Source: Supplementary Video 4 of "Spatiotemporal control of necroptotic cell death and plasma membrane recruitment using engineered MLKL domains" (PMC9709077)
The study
The authors fuse residues 1-140 of human MLKL, the executioner protein of necroptosis, to CRY2olig, a plant photoreceptor domain that self-associates in blue light. An N-terminal FLAG tag is added. They test how cultured human cells respond when this fusion is activated by light.

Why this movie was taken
It is part of the basic characterisation of the tool. HEK293T cells express FLAG-MLKL-CRY2olig-mCherry (red, shows where the fusion protein is). Two probes are present: Cy5-Annexin V (green, binds phosphatidylserine exposed at the cell surface) and Sytox green (shown in magenta, a nucleic acid dye kept out of cells with an intact membrane). Single merged panel, live confocal imaging. The printed clock, read as min:s, runs from -01:00 to 29:30 over 62 frames, about 30 s apart. Blue light was given at 00:00; negative times are before stimulation. Whether light was repeated later is not stated for this movie. No scale bar is visible in the frames supplied.

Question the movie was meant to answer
What happens to the distribution of the fusion protein, to cell shape, and to the two probe signals after blue light, and when?

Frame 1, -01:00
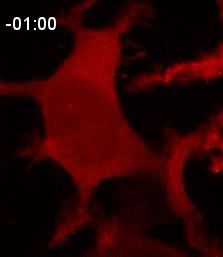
In necroptosis, RIPK3 phosphorylates MLKL's pseudokinase domain, which frees the N-terminal four-helix bundle. MLKL then oligomerises, binds acidic phospholipids of the plasma membrane and breaches it. The fusion here keeps that N-terminal killer region, but residues 1-140 lack the pseudokinase domain, so CRY2olig self-association in blue light replaces the upstream kinase signal. The experiment asks whether forced clustering alone sends the protein to the membrane and kills the cell. Annexin V will report phosphatidylserine reaching the outer surface, or inner-leaflet lipid made accessible by rupture, and Sytox green will report nucleic acids becoming reachable through a leaky membrane.

One minute before light, the fusion is dispersed and the cells look healthy. In the central HEK293T cell, mCherry fills the cytoplasm and processes smoothly, with no bright rim at the plasma membrane and no obvious clusters. A broad, dimmer central area is probably the nucleus, where the fusion is present but less concentrated. The cell is spread and anchored by tapering processes, with concave edges between them, as expected of adherent cells with a working cytoskeleton and normal volume. Expression of the unstimulated fusion has therefore not visibly harmed its shape. Both probe channels are blank, without even background, so they were probably not recorded here; lipid asymmetry and membrane sealing cannot be judged before light.

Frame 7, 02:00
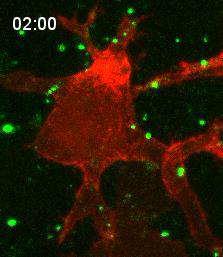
Blue light has driven the fusion from dispersed protein into clusters and onto membranes within two minutes. The mCherry signal is still smooth at 00:00 but grainy by 00:30, with parts of the cell edge already outlined. That fits CRY2olig self-association raising the avidity of the MLKL helical bundles for acidic lipids. By 02:00 thin rims trace the lower edge of the central cell and its neighbour's process, while a dense patch has built up on one side of the probable nucleus. The patch may be clusters on internal membranes, perhaps Golgi, or cytoplasm compacted as that end narrows. The cell body is pulling in there and its processes are thinning, probably through cortical contraction, yet it remains attached.

Neither Annexin V nor Sytox labels the cell broadly. The Annexin V-positive specks, many outside cells, appear together with background signal at 00:30, when probe imaging starts, so they cannot be read as a response to light. Sytox green is itself excited by blue light, so imaging it in each frame probably keeps re-activating CRY2olig.

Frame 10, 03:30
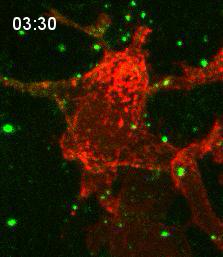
The fusion is coarsening from a fine dispersion into discrete assemblies while the cell loses its grip. The dense patch has broken into granules and short strands separated by dark gaps, and these spread toward the cell centre. This weakens the idea that the patch was only compacted cytoplasm. The gaps may be organelles or vesicles that exclude or are coated by the fusion.

At 02:30 the cell pushes out a smooth bleb at its lower-left corner. It shrinks by 03:00, and that edge is then crowded with mCherry grains. Cortical contraction probably drives both the bleb and the retraction of the lower processes, though ion leak through MLKL-damaged membrane could add swelling.

Annexin V now labels whole stretches of the left and upper-left processes, not just specks; the left one swells at 02:30, then thins. Phosphatidylserine is thus probably becoming accessible locally, before the cell body. Sytox shows no clear nuclear signal, so any breach has not visibly admitted the dye to the nucleus.

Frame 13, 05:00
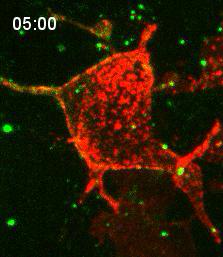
The fusion is leaving its soluble pool for membranes and clusters, and the plasma membrane is losing its lipid asymmetry around the cell body. Between 03:30 and 05:00 the haze between granules darkens, puncta spread through most of the cell, and a crisp rim sharpens along its edge. Puncta now overlie the probable nucleus, through clustering above or inside it, or because the rounding cell shifts in the focal plane.

Annexin V, earlier confined mainly to processes, lines parts of the upper-left and left margins by 04:00, the lower edge by 04:30 and much of the rim by 05:00. Scrambling or local MLKL damage could expose phosphatidylserine; the absence of clear nuclear Sytox argues against a wide breach so far.

The lower-left corner retracts to a short spike, the lower processes thin to strands, and the upper edge bows outward. Cortical tension with failing adhesion probably explains this, perhaps with early swelling. Neighbours also become punctate, so the response is not unique to this cell.

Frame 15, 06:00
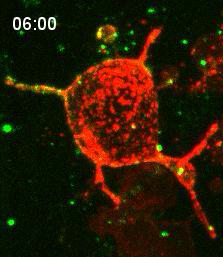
The central HEK293T cell is rounding up as its attachments fail, with no sign yet that its nucleus is taking up Sytox. Its slanted upper edge becomes a dome, the broad sheet toward the lower-right process narrows to a neck, and the lower-left fork withdraws into a single stalk. The left process pulls its tip back into view. The outline draws in slightly rather than expanding, so cortical tension with weakening adhesion explains the shape better than swelling, although a gain in cell height would not show in this plane.

The thin process above the cell collapses abruptly between 05:30 and 06:00, leaving a rounded, Annexin V-rimmed body, probably by recoil or breakage. Annexin V remains patchy around the main cell, so lipid exposure still looks uneven.

The fusion also gathers into curved strands near the probable nucleus and a denser band at the lower-left margin. Clusters may be joining along internal membranes, or rounding may be crowding and reorienting membranes already coated with the fusion.

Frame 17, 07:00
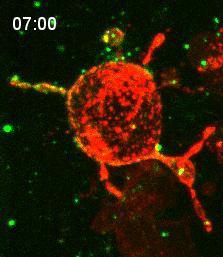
The HEK293T cell body is approaching a sphere, as expected when a tense, pressurised surface is no longer held by its anchors. Its corners smooth away as the right margin bows outward and the left margin becomes convex where the process joined it. The body does not clearly shrink, so early swelling is more plausible than at 06:00, though rounding alone could produce this outline.

The processes are losing their tubular form. The upper-right one gathers into a bulbous tip while its base thins and, by 07:00, seems almost separated from the body. The lower stalk pinches into segments, and the left process turns wavy, suggesting slack. Membrane tension acting on a weakened cytoskeleton probably drives this pearling.

The fusion condenses into a denser cap beneath the upper surface, leaving sparse cytoplasm inside the left rim. It may be clustering on crowded internal membranes. Annexin V traces that rim more continuously, so lipid exposure is probably spreading, while clear nuclear Sytox signal is still absent.

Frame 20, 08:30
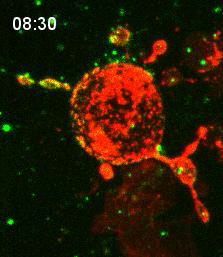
The fusion on the plasma membrane is gathering into patches, while the detached-looking processes round into beads. Along the left side, the smooth rim of 07:00 turns granular by 08:00 and is a broken row of mCherry-rich segments by 08:30. CRY2olig clusters probably keep merging within the membrane, consistent with the MLKL hotspots described in natural necroptosis. Annexin V follows the same broken pattern, so the membrane itself may instead be folding or budding; the 07:00 reading of steadily spreading exposure is therefore less secure.

The lower stalk becomes two beads by 08:00, and only one remains against the body at 08:30, probably through fusion or recoil. The left process pinches into spindle-shaped segments and the upper-right tip becomes a bulb, extending the pearling. Inside, the cap thickens and grows toward the cell centre, as its strands merge.

The body's diameter barely changes, so swelling gains no support. There is still no clear nuclear Sytox signal: membrane remodelling precedes detectable nuclear dye entry.

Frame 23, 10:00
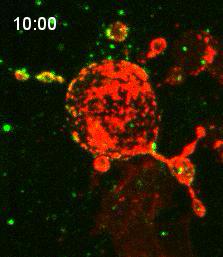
The fusion is drawing into fewer, more separate domains, both on the plasma membrane and inside the cell. Along the left margin the gaps between mCherry-rich segments widen until, by 10:00, a few patches remain with little signal between them. Annexin V still marks the same patches, so coalescing clusters and local folding or budding of the membrane both remain possible. Inside, dark clefts open through the upper cap, mostly between 09:30 and 10:00, splitting a surface layer from deeper strands; the 08:30 picture of steady merging was too simple. Internal membranes may be separating, or fluid-filled compartments that exclude the fusion may be expanding.

The upper-right bulb now shows a clear rim around a dark lumen, and the bead under the body starts to do the same. The fusion there has probably left the soluble pool for the membrane. The left process fragments look separate from the body, though a tether too thin or out of focus to see may still join them.

The body does not enlarge and its nucleus shows no clear Sytox, so neither marked swelling nor detectable nuclear dye entry has occurred.

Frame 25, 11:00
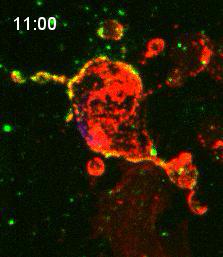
The cell's plasma membrane has very probably ruptured, letting the pressurised body collapse and Sytox reach nucleic acids. The collapse is abrupt: between 10:00 and 10:30 the body loses about a fifth of its mid-width, its right flank caves in, and corners reappear where processes pull on it. Release of internal pressure explains this better than slow contraction, although the loss could partly be a shift in shape or height. In a companion movie of the same tool, a gap opens suddenly in the fusion-coated rim and its free ends draw inward, before nuclear dye staining.

A similar gap may be opening here: at 10:30 the left rim ends abruptly, with Annexin V-positive patches beyond it. One patch remains outside the margin at 11:00, either a bud or a piece of torn edge. Annexin V also brightens along the upper rim and lower edge, perhaps by reaching the inner leaflet. Sytox first appears clearly at 11:00, as a crescent inside the lower-left margin, probably the edge of the nucleus nearest the entry site.

By 11:00 the lower-right swelling has also drawn in its upper arm and its lower arm curls, suggesting that tension is lost there too.

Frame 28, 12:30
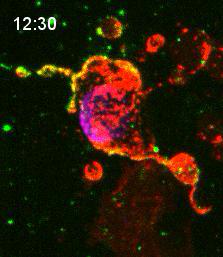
Sytox is now filling the HEK293T nucleus, so the breach inferred at 11:00 has persisted. The first crescent spreads around the left and upper nuclear edge by 11:30, brightens at each later time point, and by 12:30 dye is detectable across nearly the whole nucleus, hidden in places by mCherry clumps. The lower-left side is still about three times brighter than the far side. This graded filling suggests that dye supply through a limited opening, and binding to chromatin on the way, sets the pace, with entry at the lower left. The mCherry clumps may lie above, below or within the nucleus.

The Annexin V-positive patch beside the left margin joins the rim above by 11:30 as a hanging strand, weakening the budding interpretation. The strand ends beside the nucleus, whose left edge lacks a continuous fusion-coated rim, so it is probably a torn membrane edge, though a fold partly out of focus remains possible.

The upper surface becomes notched and the lower-right flank draws in, suggesting slack membrane after pressure loss. The lower-right swelling instead smooths into a teardrop, so it may still be sealed.

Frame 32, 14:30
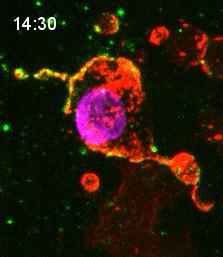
Sytox now stains the whole nucleus while continuing to load, so the HEK293T cell stays leaky and shows no sign of resealing. The dye already reached the far half faintly at 12:30; it covers about nine-tenths of the nucleus clearly by 13:00 and essentially all of it by 13:30. The near side remains almost twice as bright as the far side at 14:30. That lasting gradient fits entry near the exposed left flank, with chromatin capturing dye as it advances, although uneven chromatin or nuclear tilt could contribute.

The nucleus sits in the gap between the free end of the Annexin V-positive strand and the lower margin. The strand straightens without closing that gap, which strengthens the torn-edge reading, though a fold out of focus remains possible. The nucleus does not clearly swell.

The fusion over the nucleus is reduced to short visible strands while the cap's lower edge follows the nuclear contour, so most clusters probably lie outside the nucleus. The notched upper surface smooths slightly. The lower-right swelling keeps its shape, but lacking a visible nucleus, it cannot be judged sealed from missing Sytox.

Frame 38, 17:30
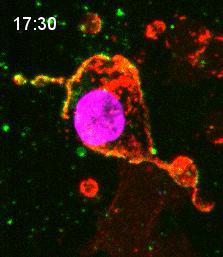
The HEK293T nucleus is nearing full Sytox loading about six and a half minutes after the dye first appeared, so the cell has not resealed. The far half brightens steadily and the near-to-far gradient almost disappears, leaving a dim upper-right region that is probably less accessible or DNA-poor. This supports delayed filling rather than permanently uneven chromatin as the main cause of the gradient, although display saturation may hide what remains. The nucleus keeps its size, and Sytox now masks some mCherry over it, so the loss of those strands need not mean that clusters left.

Annexin V builds up steadily between the hanging strand and nucleus, roughly doubling between 14:30 and 17:30 after a faint start. The protein may be entering through the breach and binding internal membranes, which would require an opening wider than Sytox needs; out-of-focus surface membrane is an alternative.

The right flank gains a thin, nearly straight mCherry edge running to the lower-right anchor. Slack membrane is probably being pulled taut or shifting into focus. The strand's free end persists, and the body does not swell.

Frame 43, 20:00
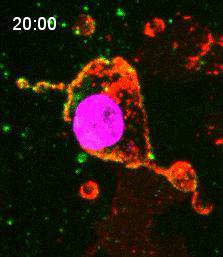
The HEK293T cell has settled into a leaky, nearly static state: it neither reseals nor disintegrates. Body, anchors and beaded processes barely change shape over these two and a half minutes, apart from a slight drift of the body, as expected once pressure is gone and little energy probably remains for active contraction. The fusion stays in its cap and rim despite the open membrane, so this pool is probably membrane-bound or too aggregated to wash out. Repeated blue light from Sytox imaging may also hold it: in a companion movie of an SsrA-tagged version, clusters disperse within about ten minutes of a 30-second pulse and the cell survives.

Sytox loading is almost complete. The dim upper-right area of the nucleus shrinks gradually to a smaller, irregular patch, probably around a nucleolus, where DNA is sparse. Most of that dimness was therefore unfinished filling. The nucleus does not swell.

Annexin V becomes slightly more distinct and granular between the hanging strand and nucleus, and a spot beside the upper nuclear edge persists. This modestly favours entry and binding to internal membranes over out-of-focus surface signal. The strand's free end remains, supporting a lasting tear, though one plane cannot prove it.

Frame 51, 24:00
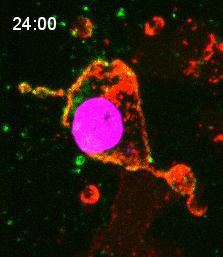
The HEK293T cell is a stable, leaky remnant, and almost all that still changes over these four minutes is the last of its DNA staining. Faint unstained spots near the nuclear edge fill by about 22:00, while the probable nucleolus persists and becomes smaller and more clearly bounded, supporting late filling around a DNA-poor body. The nucleus neither swells nor visibly spills its contents, although display saturation could hide slow changes in Sytox.

The fusion stays in the cap and rim, as expected of a pool that is membrane-bound, aggregated or still held clustered by light. Annexin V persists beside the nucleus with little growth, so binding to internal membranes remains the better guess. The strand keeps its free end: the probable tear shows no sign of repair or obvious widening.

The body and several separate-looking beads shift slightly relative to Annexin V specks stuck to the substrate. With so little change in shape, passive movement of loosely held remains is more likely than contraction.

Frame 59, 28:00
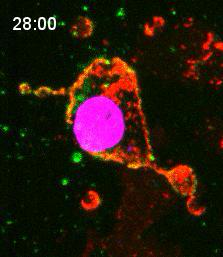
The HEK293T cell remains an open, leaky remnant, changing mostly through slow settling. Its nucleus keeps its size and full Sytox load, and the probable nucleolus stays as a faint compact spot, so dye binding has reached a plateau. A small Sytox-positive spot persists in the cytoplasm near the lower-right anchor, perhaps RNA or DNA outside the nucleus.

The free membrane strand shifts toward the nucleus without closing the gap, so the probable tear still shows no repair. Annexin V signal between the strand and nucleus still rises slowly, as expected if the protein keeps entering and binding internal membranes, although the approaching strand may add to it. The fusion keeps its cap and rim. A small Annexin V-positive particle drifts away from the lower margin, probably loose debris or a shed vesicle.

The dim neighbour below is not wholly unresponsive: it is narrower than early in the movie and carries clusters along its edges. It nevertheless keeps a smooth haze over these minutes and shows no clear Sytox. It probably carries too little fusion to cross the lethal threshold, but its nucleus may lie outside the field, so missing Sytox does not prove that it is intact.

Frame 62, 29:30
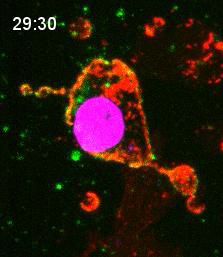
The HEK293T cell ends the movie as an open, non-repairing remnant with no further event. Its nucleus stays fully Sytox-loaded at constant size, the probable nucleolus remains a faint compact spot, and the membrane strand still ends freely. The thin neck to the lower-right swelling, the swelling itself and the taut right flank vary slightly from frame to frame without a clear trend, so nothing shows that tension is still being released. The absence of change fits a cell whose pressure and active contraction are spent.

The dim neighbour keeps its haze and edge clusters without clear Sytox. Retained haze fits an intact membrane, though its nucleus may be out of view.

Overall, clustering and membrane recruitment began within a minute of light, local Annexin V labelling of processes followed by about 03:00 and of the body margin by 04:00, and collapse at 10:00-10:30 preceded clear Sytox entry at 11:00. In natural necroptosis, phosphatidylserine is likewise exposed before the membrane becomes permeable [PMC5501695]. The order is as expected if the clustered MLKL fragment ultimately breaches the membrane.

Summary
In this tool, light-driven CRY2olig clustering stands in for RIPK3, bringing MLKL's killer region together so that it can bind and damage membranes. Before light, the fusion is dispersed through a spread HEK293T cell. By 00:30 it is grainy and partly outlines the cell; by 06:00 it forms a rim, puncta and internal strands. Annexin V marks stretches of process by 03:00, parts of the body margin by 04:00 and much of the rim by 05:00, so phosphatidylserine probably becomes accessible locally first. The cell meanwhile loses its anchors and rounds by about 07:00 without clear swelling, while its processes bead. Its body loses about a fifth of its mid-width between 10:00 and 10:30, probably through rupture and pressure loss. Sytox appears as a crescent at 11:00, reaches across the nucleus by about 13:00, and nears full loading by 17:30. Thereafter the cell remains leaky, with no sign of resealing, and the retained fusion is probably membrane-bound, aggregated or held clustered by repeated blue light.

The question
The movie answers the order and timing clearly for one cell, but the wider question only partly. The fusion leaves its dispersed state by 00:30 and becomes clustered and rim-bound (compare -01:00 with 06:00). The cell retracts and rounds over 02:00-07:00, then collapses at 10:00-10:30. Annexin V labels processes by 03:00, the body margin from 04:00, and the rim more continuously by 11:00. Clear nuclear Sytox begins at 11:00, covers the nucleus by 13:00-13:30 and nears completion at 17:30. In another movie of the tool, two cells also shrink abruptly before Sytox appears. The probe channels are blank before 00:30, so their baseline is unknown. Sytox imaging probably re-stimulated the cell in each frame. Without dark, CRY2olig-only or non-binding MLKL controls, this movie alone cannot prove that clustered MLKL caused the death.

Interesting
1. The breach is probably one lasting tear. Sytox enters from the lower left, and a membrane strand beside the nucleus still ends freely at 29:30. A companion movie shows a gap opening in the rim of another cell, its free ends drawing inward before nuclear dye staining. Fairly confident; a fold could look similar here. Fast z-stacks with an independent membrane dye and dextrans of graded size would test for a tear and its width.

2. Annexin V labels processes first, about eight minutes before clear Sytox, and the processes later bead. In natural necroptosis phosphatidylserine exposure also precedes permeabilisation [PMC5501695]. High surface-to-volume ratio may concentrate membrane-bound fusion in processes, or calcium, which rises within a minute of light in a companion movie, may trigger scrambling and cytoskeletal loss. The order is fairly certain here, the cause is not. Calcium imaging alongside Annexin V, scramblase (such as TMEM16F) knockout and actin or microtubule reporters could separate these.

3. The dim neighbour narrows and gathers edge clusters but keeps its haze and shows no clear Sytox. Killing may require a threshold fusion concentration. This is tentative, from one cell whose nucleus may lie outside the field or focal plane. Scoring mCherry against clustering and Sytox time in many cells, across light doses, would test it.

